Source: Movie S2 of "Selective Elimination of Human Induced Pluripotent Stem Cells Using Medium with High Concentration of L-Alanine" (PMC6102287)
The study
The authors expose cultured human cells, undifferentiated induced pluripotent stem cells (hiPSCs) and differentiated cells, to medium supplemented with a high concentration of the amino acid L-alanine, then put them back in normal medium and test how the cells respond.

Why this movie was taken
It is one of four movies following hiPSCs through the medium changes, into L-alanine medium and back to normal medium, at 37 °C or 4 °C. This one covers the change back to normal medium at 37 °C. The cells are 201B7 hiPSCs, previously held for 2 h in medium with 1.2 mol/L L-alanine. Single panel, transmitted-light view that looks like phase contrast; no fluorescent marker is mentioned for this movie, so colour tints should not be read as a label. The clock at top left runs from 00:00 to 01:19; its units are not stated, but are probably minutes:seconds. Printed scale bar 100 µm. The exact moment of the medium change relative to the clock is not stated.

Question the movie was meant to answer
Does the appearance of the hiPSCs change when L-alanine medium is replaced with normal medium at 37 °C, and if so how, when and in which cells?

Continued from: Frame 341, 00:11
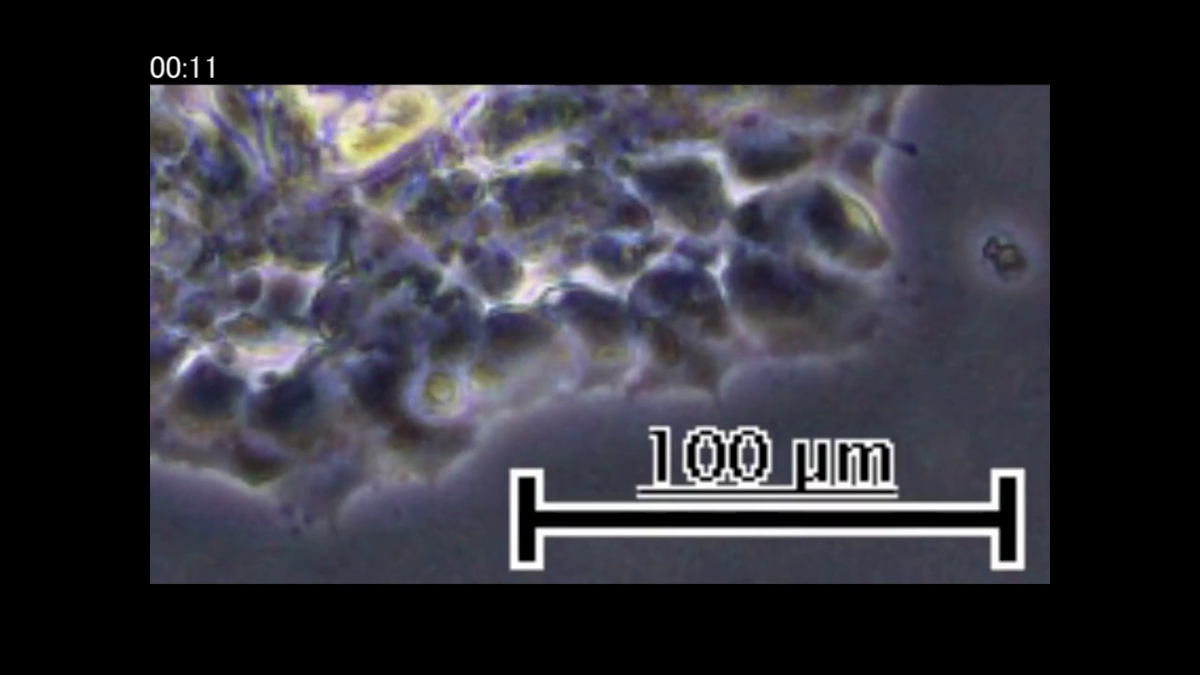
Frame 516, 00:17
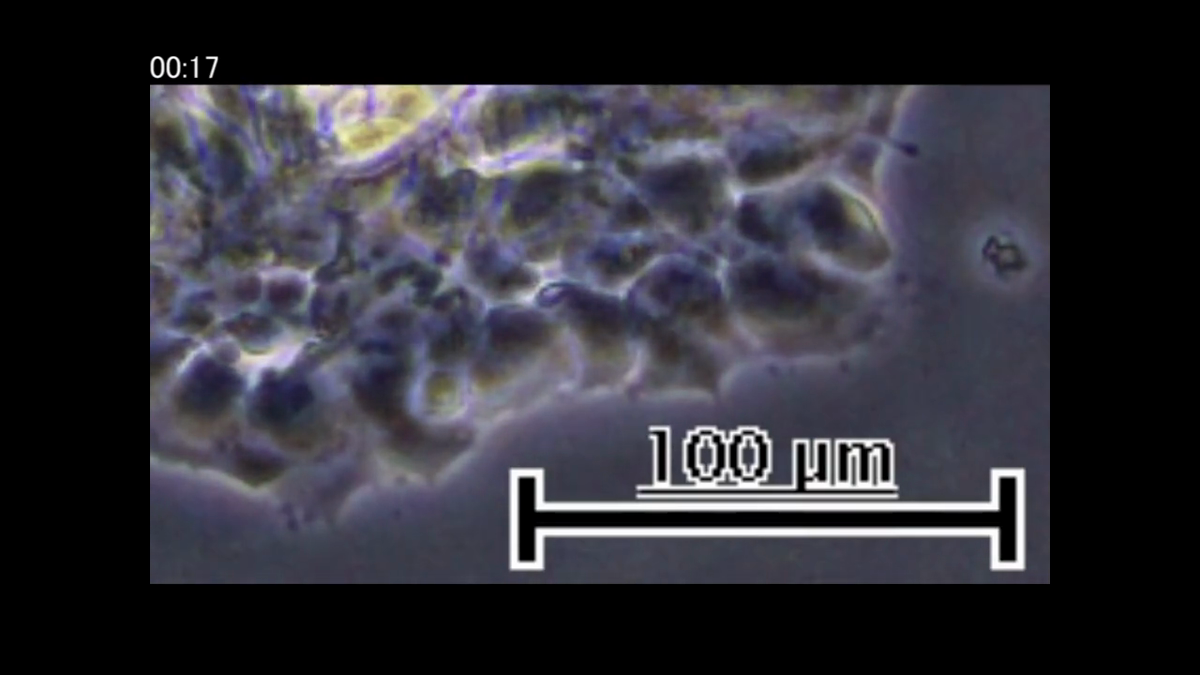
The hiPSCs keep taking up water, and swelling now fills the larger gaps that earlier stayed open. The gap in the colony's middle narrows steadily to a thin channel, losing more than half of its bright area as cells on both sides bulge into it. The gap toward the opposite flank shrinks more slowly, by about a third, as rounded bodies press in from its edge. The bright gaps between the flank cells nearest the isolated body also dim markedly, so these cells are still swelling against one another. No cell visibly crawls, so expansion of anchored cells, rather than migration, probably closes these spaces.

At the rim of the middle gap, one small protrusion grows into a clear, smooth-edged oval and persists, strengthening the bleb reading. Its pale interior fits watery cytoplasm pushed out where membrane has come away from the actin cortex, though a vacuole is possible.

The outer margin barely moves. Whether the cells are releasing alanine or ions to limit volume cannot be seen. No cell visibly ruptures or detaches.

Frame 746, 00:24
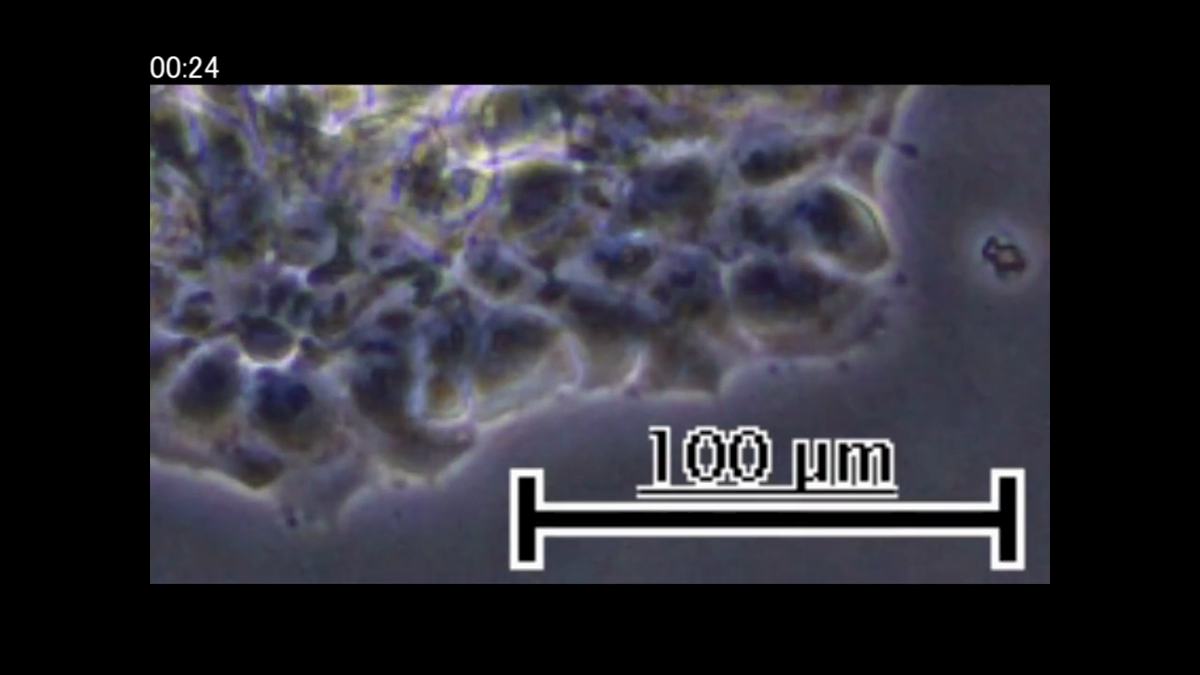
The hiPSCs keep swelling, and the response now reaches the thick refractile mass, which gradually loses its bright bulk and sharp border. Water entering piled-up cells would lower their refractive index. Reshaping of the pile could contribute, but a general focus shift is unlikely because the isolated body stays sharp. Beside it, a broad, smooth arc bulges out around a dark cell body, mostly in the first few clock seconds, then persists. It is probably a large bleb or lifted membrane, though an overlapping swollen cell could look similar.

The middle gap has now all but closed. The oval at its rim shrinks to a dark remnant as neighbours press in, so it was either retracted, squeezed or covered; its disappearance does not show rupture. Toward the opposite flank, a rounded cell bulges farther into the remaining gap, leaving a thin bright crescent.

The flank cells and outer margin change little, so substrate anchorage holds while thick, crowded regions catch up. No cell clearly bursts.

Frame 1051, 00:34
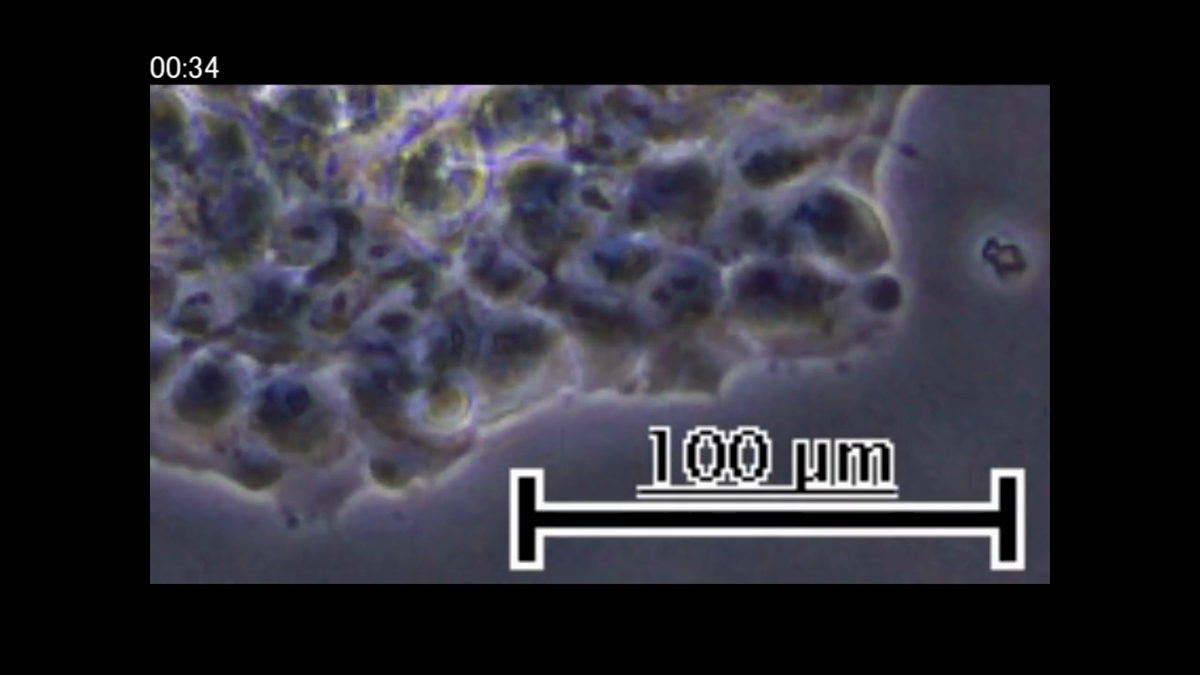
The hiPSCs keep swelling, and blebbing now reaches the outer margin at two places. At about 00:32 a dark, rounded knob begins to bulge from the margin next to the small rounded body beside the translucent patch, and it widens steadily. About a second later, beside a flank cell near the isolated body, a smooth, dark sphere emerges and enlarges within about two clock seconds to roughly 8 µm. Growth in place favours blebs over drifting debris: pressurised cytosol probably lifts membrane off the actin cortex. This shows that marginal cells, though nearly steady in outline until now, are under strain.

Inside the colony, the gap toward the opposite flank loses its bright crescent in the first few seconds as neighbours meet. The refractile mass thins further, and the arc beside it becomes a rounder outline. Several interior cells show compact dark bodies, perhaps nuclei or nucleoli, within paler surroundings, as diluted cytoplasm would allow.

The small rounded body beside the translucent patch gains a crisp bright rim, which fits a taut, swollen cell or bleb. The margin otherwise holds, and no cell visibly bursts or detaches.

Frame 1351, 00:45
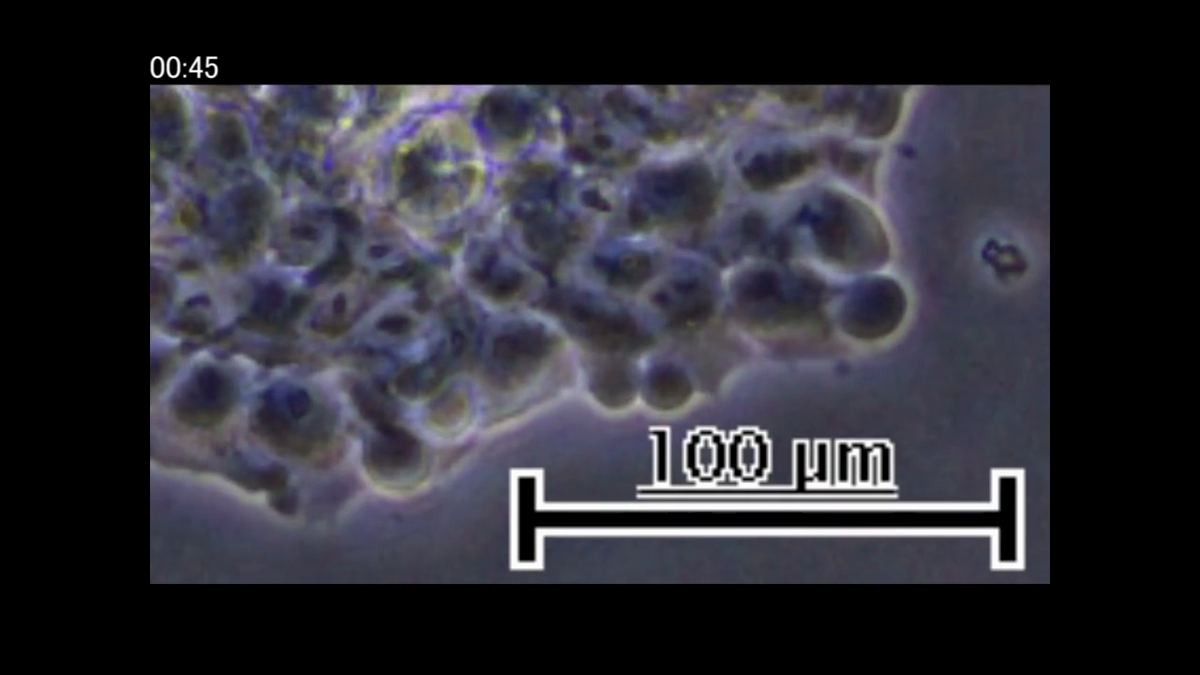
The hiPSCs now accommodate further swelling mainly by blebbing at the colony's free edge. The flank bleb widens from about 8 to 14 µm, roughly a fivefold rise in volume if spherical, fastest in the first few clock seconds and then more slowly. From about 00:36 two tiny spheres emerge side by side at the thin part of the margin between the flank and the translucent patch and grow steadily to about 10 µm, separated by a bright notch that may be an anchored point or junction. Beside the translucent patch, the marginal knob that had just begun to bulge becomes a larger smooth sphere.

Growth in place favours blebs over drifting debris or arriving cells. Cytosol is probably pushed in from the cell body, while water also crosses the bleb's own membrane. In other cells, a rebuilt actin cortex pulls blebs back over about 1–2 minutes (PMC4632591); none of these marginal blebs retracts here, but some ten seconds of growth is too short to show that cortex repair has failed.

The packed interior changes less, as neighbours may brace its membranes. No bleb visibly bursts or detaches. The spheres' thickness may explain their darkness, so it is weak evidence for dense cytoplasm.

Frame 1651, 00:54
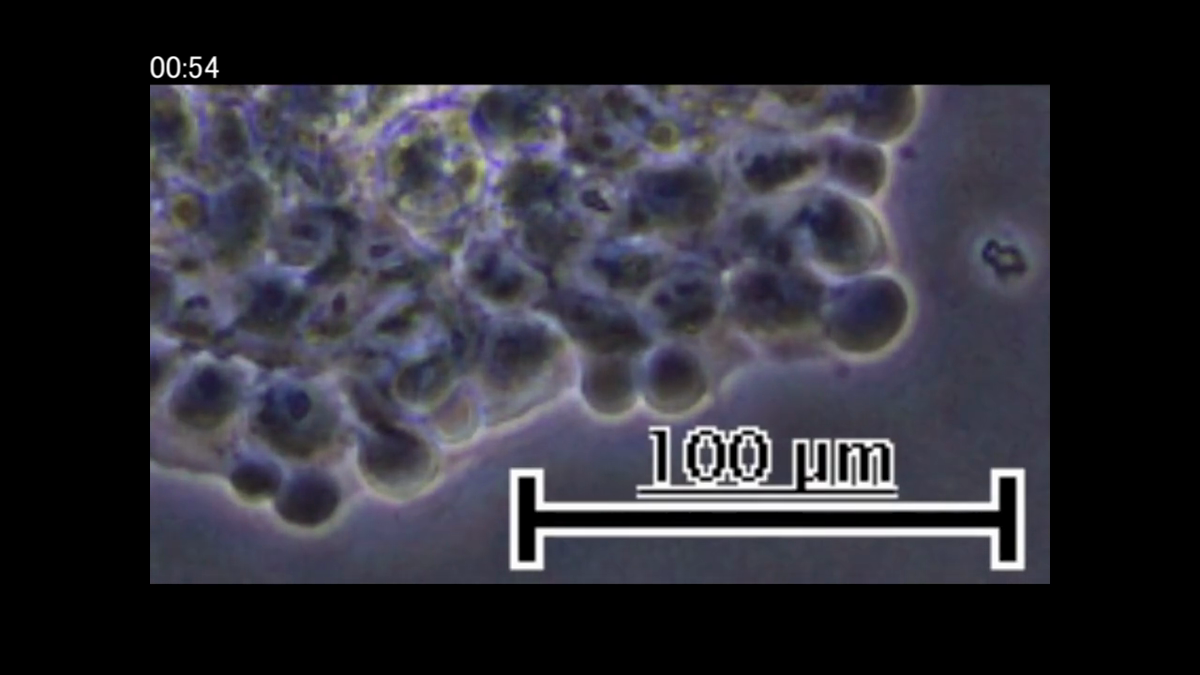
The hiPSCs are still swelling, and blebbing has spread along most of the visible free edge, so the smooth margin becomes scalloped. Toward the opposite flank, two small marginal knobs inflate into neighbouring spheres about 10 and 13 µm across, fastest in the first few clock seconds. Existing blebs grow more slowly: the large flank bleb reaches about 17 µm, nearly doubling in volume if spherical. Its outer edge barely moves while it spreads back toward the cell and its base broadens, as if more membrane were peeling from the actin cortex.

Farther along the flank, another cell steadily bulges outward. Inside the broad flank dome, a pale crescent gradually opens between the dark body and the outer membrane, probably a lifted membrane or a bleb seen from above.

Small ring-like bodies also sharpen within the crowded interior, perhaps vacuoles or small blebs. No bleb retracts or visibly bursts, so any solute release or cortical repair has not yet caught up. The colony stays attached, and blebbing alone does not settle survival.

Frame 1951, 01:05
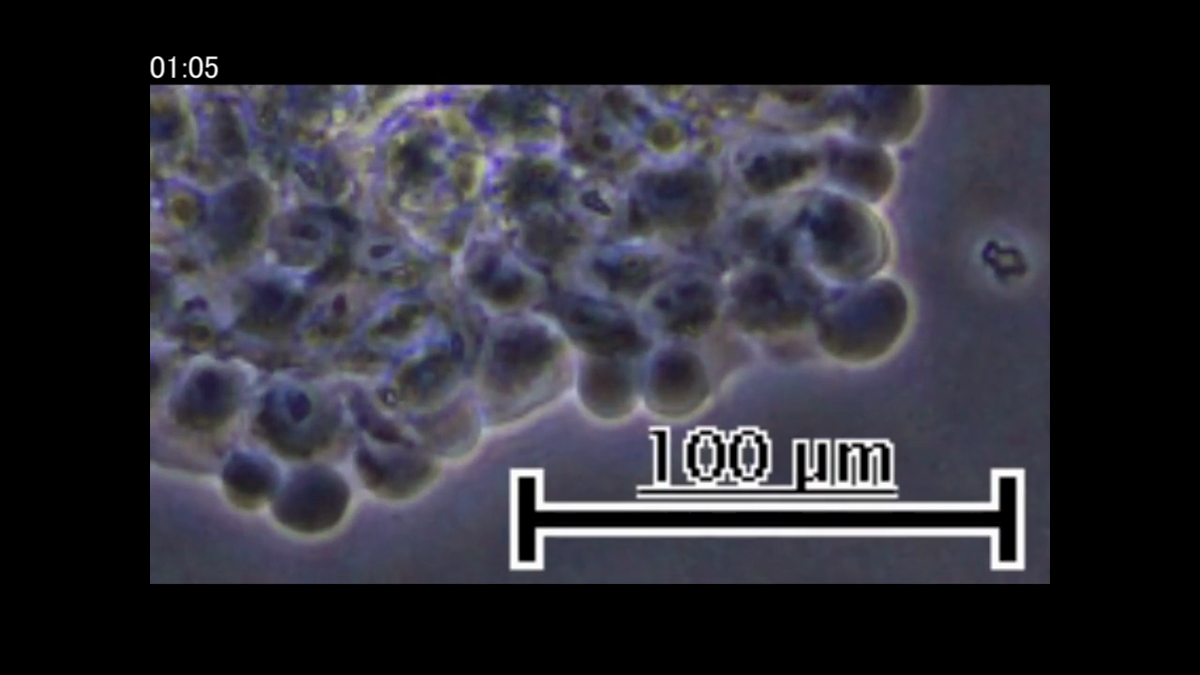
The hiPSCs are still swelling, but one marginal bleb now abruptly loses tension, the first clear reversal here. At about 00:57, between two successive captured images, the interior of the smooth sphere beside the translucent patch lightens, and a tiny ring-shaped particle appears in the cell body behind it and persists. Over the next two or so clock seconds the taut, bright-edged dome flattens and a pale line divides it from that dark cell body. Its footprint barely moves. The small, bright-rimmed rounded body next to it, present since early in the response, then pales less sharply against its surroundings and spreads outward at about twice its earlier rate, by some 2 to 3 µm by the end.

In other cells, a rebuilt cortex retracts blebs over 1–2 minutes (PMC4632591), so a loss within a fraction of a second favours a membrane tear leaking cytosol, or a sudden shift of fluid back into the cell or toward its neighbour. No escaping material is visible, so lysis is unproven, and the collapse does not show the cell's fate.

Elsewhere, the pair toward the opposite flank keeps inflating, to about 11 and 16 µm, and the large flank bleb elongates, so inflow there still outpaces any solute release or cortical repair. The isolated body stays sharp, and the colony remains attached.

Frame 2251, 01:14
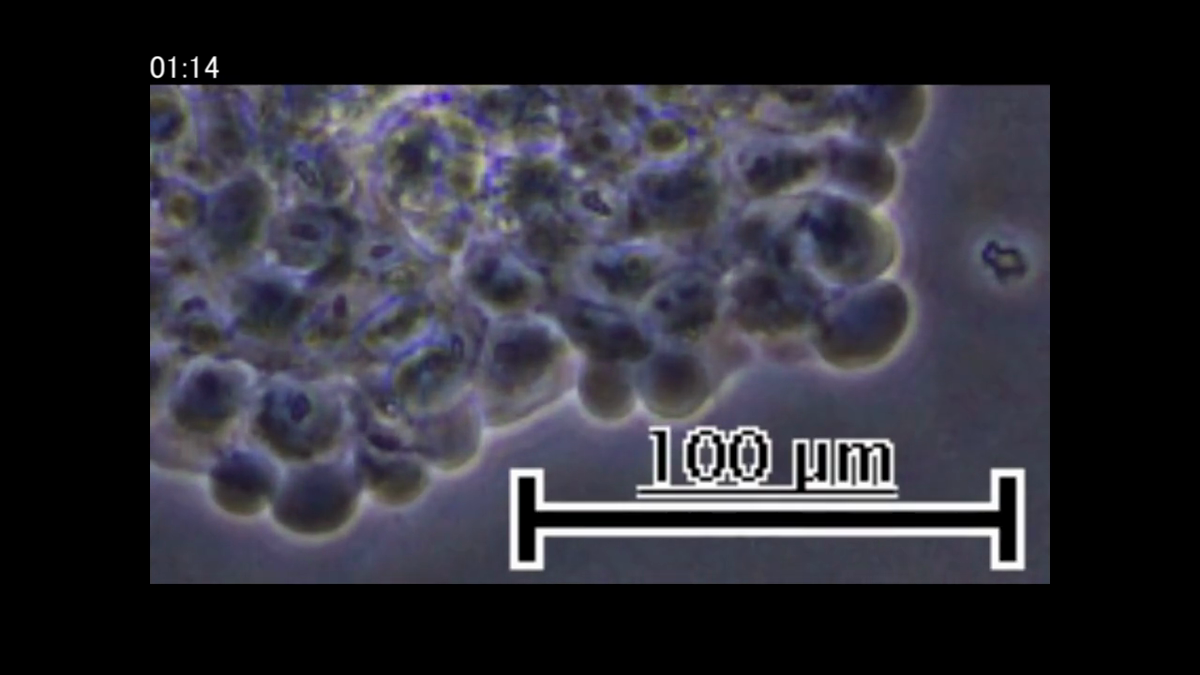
The hiPSCs keep swelling, but the bleb that lost tension beside the translucent patch now shrinks while its neighbours grow. Its width falls gradually from about 17 to 14 µm and its outline stays rounded, while the rounded body next to it enlarges outward by about another 1 µm, more slowly than just after the collapse. This could be cytosol passing between two protrusions of one cell, but the rounded body was already separate long before the bleb formed and may be a different cell, swelling independently into the space left beside it. Actomyosin retraction or a slow leak could also shrink the bleb, with the swollen sphere on its other side pressing in. The steady decline argues against a large, open tear.

The pair toward the opposite flank inflates further, to about 14 and 18 µm, so net water entry still outpaces any volume regulation there. In the broad flank dome, the outer membrane bulges about 2 µm farther and the line inside it fades, as if cytosol were filling the space beneath lifted membrane. The large flank bleb extends back along its cell by about 2 µm.

The packed interior barely changes. No cell visibly bursts or detaches.

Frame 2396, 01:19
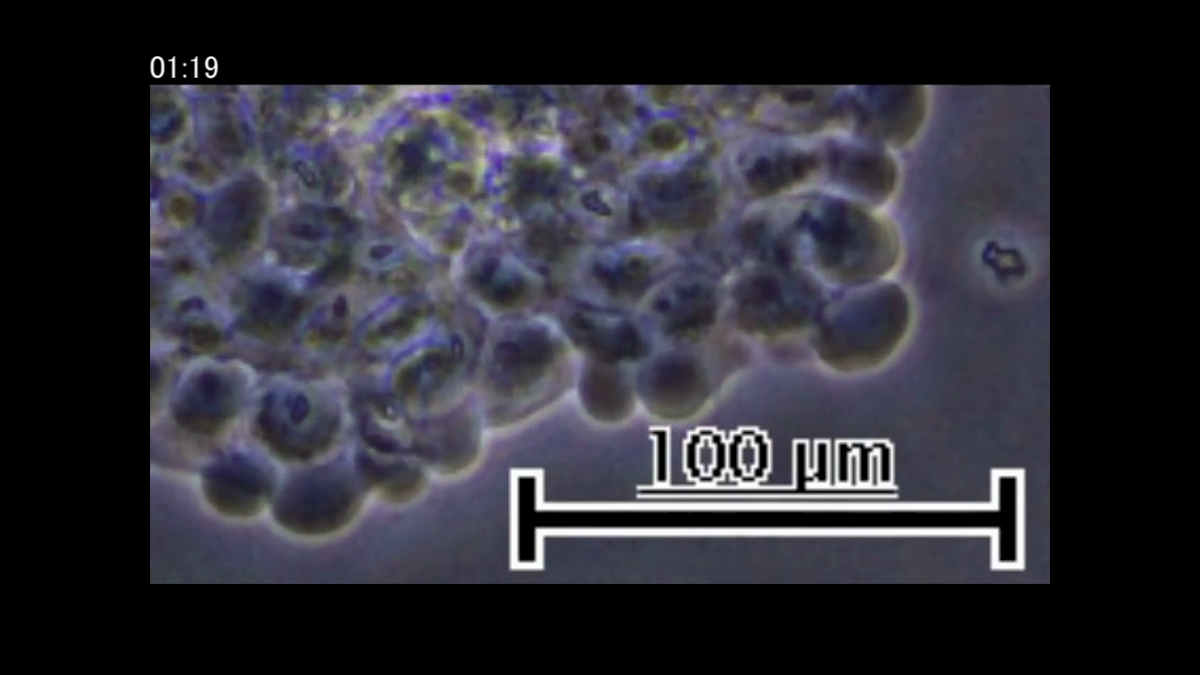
The hiPSCs are probably still taking up slightly more water than they can offset when the movie ends, but the pace is now slow and local. Toward the opposite flank, the smaller bleb of the pair widens from about 14 to 16 µm while its larger neighbour barely grows. The broad flank dome, the large flank bleb and the rounded body beside the translucent patch each extend by about 1 µm or less. Other marginal blebs and the packed interior nearly hold their size.

Beside the translucent patch, the bleb that lost tension stays small and flattened, and the dark cell body behind it still shows bright, curved folds. That cell has probably lost some cytosol or internal tension, so a leak remains possible alongside transfer to its neighbour; no escaping material is visible.

Across the movie, condensed cells rehydrated, closed their gaps, then blebbed at free edges. In chondrocytes, swelling lasts a few minutes before volume regulation reverses it (PMC9909316), so the lack of general bleb retraction by 01:19 settles neither recovery nor death. The colony remains attached.

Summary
Water crosses hiPSC membranes within seconds, whereas solute release and cortex repair are slower, so a fall in outside osmolarity first makes cells swell. Known neutral amino acid transporters could have loaded these cells with alanine, adding to the pull, but this movie cannot show that.

At 00:00 the colony is attached but condensed, with dark, irregular cells separated by gaps. Abrupt paling at 00:02–00:04 is mostly optical, from the liquid exchange; a lasting change in the isolated body's look suggests normal medium has arrived by about 00:04. From then the cells become smooth and rounded. The narrow interior seams close first, the middle gap by about 00:23 and the gap toward the opposite flank by about 00:30, probably by swelling in place rather than crawling.

Blebs appear inside the colony by 00:11. At the outer margin they emerge from about 00:32 and spread until the edge is scalloped, where internal pressure probably lifts membrane off the actin cortex. One marginal bleb abruptly loses tension at about 00:57 and then shrinks. Growth slows by 01:19 without general bleb retraction. The colony stays attached, and no cell visibly bursts.

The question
Yes, the cells' appearance changes, and the movie shows this clearly; timing and cause are answered only partly. Condensed cells at 00:00 have become rounded by 00:11 across the colony, with narrow interior seams closing before the wider gaps. By 00:45 most gaps have closed and smooth blebs bulge from margin cells; by 01:19 blebs line most of the visible free edge, while packed interior cells change less. The 00:03 frame should not be read as a cell response.

In the companion movie at 4 °C, the same medium change dims the bright seams only slowly, to half by about 00:58 instead of about 00:12, and no large margin blebs appear. The strong response therefore depends on temperature. Cold slows alanine uptake, water permeation and cortex dynamics alike, so this does not identify which matters. One colony edge per condition, with no viability marker and no alanine measurement, cannot separate alanine-driven swelling from simple rehydration, or recovery from death.

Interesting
1. Large, lasting blebs form mainly at the colony's free edge. Neighbours and junctions may brace interior membranes, or edge cells may have weaker cortex attachment. The pattern is fairly certain, though crowding may hide interior blebs; the cause is a guess. Image membrane and F-actin in three dimensions, with E-cadherin blocked or new edges cut.

2. Margin blebs follow the first rounding by nearly 30 clock seconds, mostly keep growing, and are absent at 4 °C over the same time. Cells may first use up folded membrane, then overshoot because they retain alanine. The delay is clear; the explanation is moderately likely. Measure cell volume and alanine, compare a poorly absorbed osmolyte at equal osmolarity, load and release at different temperatures, and block alanine uptake or volume-regulated anion channels.

3. The bleb beside the translucent patch loses tension within a fraction of a second, and the rounded body next to it then spreads faster. Cytosol may pass between them, or the bleb may leak and its neighbour, perhaps another cell, may simply swell into the space. The sequence is visible, but the link is uncertain. Use a cytosolic dye with propidium iodide and a myosin inhibitor.

